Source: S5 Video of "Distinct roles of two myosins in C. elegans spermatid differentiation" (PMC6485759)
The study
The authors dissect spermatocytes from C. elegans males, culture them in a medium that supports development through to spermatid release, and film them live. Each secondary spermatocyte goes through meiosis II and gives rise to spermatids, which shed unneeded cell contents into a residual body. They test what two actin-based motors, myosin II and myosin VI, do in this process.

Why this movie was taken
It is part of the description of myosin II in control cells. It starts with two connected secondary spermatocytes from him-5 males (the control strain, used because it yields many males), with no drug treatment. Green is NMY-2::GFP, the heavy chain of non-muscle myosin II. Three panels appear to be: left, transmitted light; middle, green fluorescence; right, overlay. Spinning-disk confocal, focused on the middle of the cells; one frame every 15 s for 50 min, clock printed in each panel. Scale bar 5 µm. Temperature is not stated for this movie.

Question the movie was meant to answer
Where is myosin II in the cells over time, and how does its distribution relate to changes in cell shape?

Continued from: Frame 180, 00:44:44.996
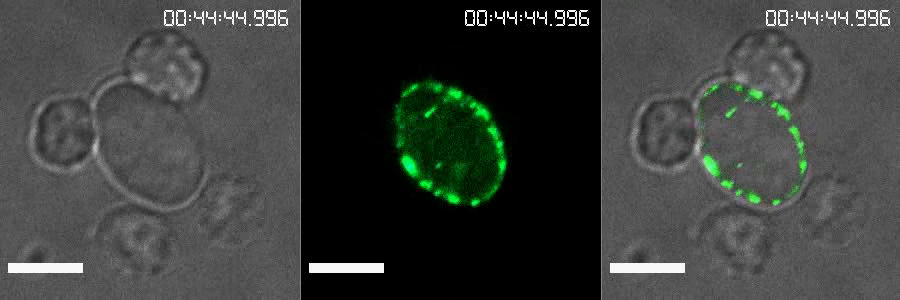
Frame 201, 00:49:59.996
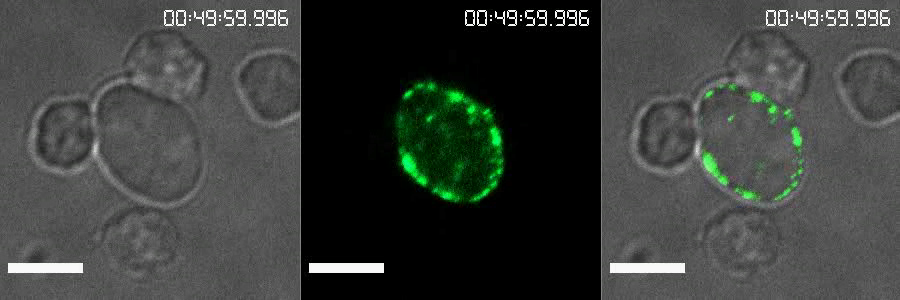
The freed lower-sister spermatid is now fully separate. From the residual body's outer end it leaves by 46:30, wavers, and by 49:59 has moved round toward the upper sister's side, with roughly 3 µm of medium between. This makes the slack tether I left open unlikely. It probably drifts passively, and NMY-2 shows no ring or surge where it had rested. The last-necked spermatid has probably come loose too: at 46:30 to 46:45 it moves about 0.8 µm away, with medium visible between, and by 47:45 it is back beside the body. It stays blurred, so a thin tether at another height cannot be excluded. Both upper-sister spermatids remain in contact.

Myosin II stays in the residual body, whose shape barely changes. The crowded NMY-2 row left by the smaller bridge wedge breaks into fewer, coarser clumps after about 46:30, probably as filaments cluster or disassemble. The larger bridge clump persists without indenting the cortex. Inside, the rod shortens to a spot and dims, while another spot brightens near 46:30 and fades by 49:00, fitting loose, short-lived filament clusters.

Over the movie, myosin marks early furrowing, then is retained by the residual body as spermatids form and leave without concentrated NMY-2.

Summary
Two sister secondary spermatocytes attempt meiosis II cleavage, then sort myosin II into residual bodies while spermatids bud off. NMY-2 starts mainly as one compact body at the inter-sister bridge. It loads onto the outer cortex (to 4:45), concentrates in indenting furrows (5:45–6:45), and the bridge body splits into opposing inner crescents. From 4:45 the sisters also lengthen (the lower from about 10.4 to 14.6 µm by 11:15), and cytoplasmic NMY-2 drains from the end lobes but stays in the middle. From about 8:00 the outer bands fragment; by 9:15 the upper notch has eased and the boundaries across both cells have faded, leaving peanut shapes with apparently shared cytoplasm. By 10:15 new indentations form at lobe borders, and the middle zone bulges into a residual body, clearly by 11:45. It keeps NMY-2, while the lobes round into spermatids nearly free of it. Neck spots and tails shrink between 13:45 and 19:45. The residual bodies stay joined through an open bridge, which widens slowly from about 24:00 and faster from 29:15, until they form one oval (35:45). One lower-sister spermatid shifts away from 36:45 and is clearly separate by 49:59. The last-necked one briefly moves about 0.8 µm away at 46:30, so it is probably free; both upper-sister spermatids remain in contact.

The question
The movie answers the distribution question clearly and the shape relationship partly. Myosin II goes from the bridge (0:00) to the cleavage furrows, then to beaded cortex between prospective spermatids (9:15), then to necks and residual-body cortex (15:30), and finally to residual-body cortex alone (29:15, 49:59). Its concentration accompanies furrow ingression at 5:45–6:45 and new indentations at lobe borders by 10:15; its fragmentation accompanies the easing of the upper furrow. Later the link loosens: necks narrow as their NMY-2 fades, dense bridge wedges do not constrict, and a spermatid leaves without a local ring or surge. These are correlations in one optical plane from one pair of cells, without actin, membrane or chromosome markers, so they cannot show that myosin is required.

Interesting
1. The old bridge myosin apparently splits to supply both inner furrows (5:45–8:00). Inherited myosin could seed the next division. Moderately sure of the splitting, less of the reuse. Test: photoconvert tagged NMY-2 at the bridge and follow it in 3D.

2. The meiosis II furrows do not complete; the mid-cell boundaries fade and indentations reappear at the lobe borders (8:00–10:15). Incomplete cleavage might leave a shared middle that becomes the residual body. Another control movie from the study also shows four-lobed pairs becoming peanuts. Fairly sure of the shape change; whether cytoplasm stays continuous is inferred. Test: image membrane and chromosome markers in 3D, and photobleach or photoactivate a cytoplasmic protein in one lobe to measure exchange.

3. The sisters' residual bodies merge through a bridge lined with dense NMY-2 (24:00–35:45). This myosin may lack a tense ring, allowing surface tension to open the bridge. Residual bodies also join in three other control movies from the study, so merging is usual in this culture. Confident of the merging, unsure of the mechanism; culture conditions might contribute. Test: compare intact gonads, laser-cut the wedges and measure recoil, image actin, and inhibit myosin acutely after budding.

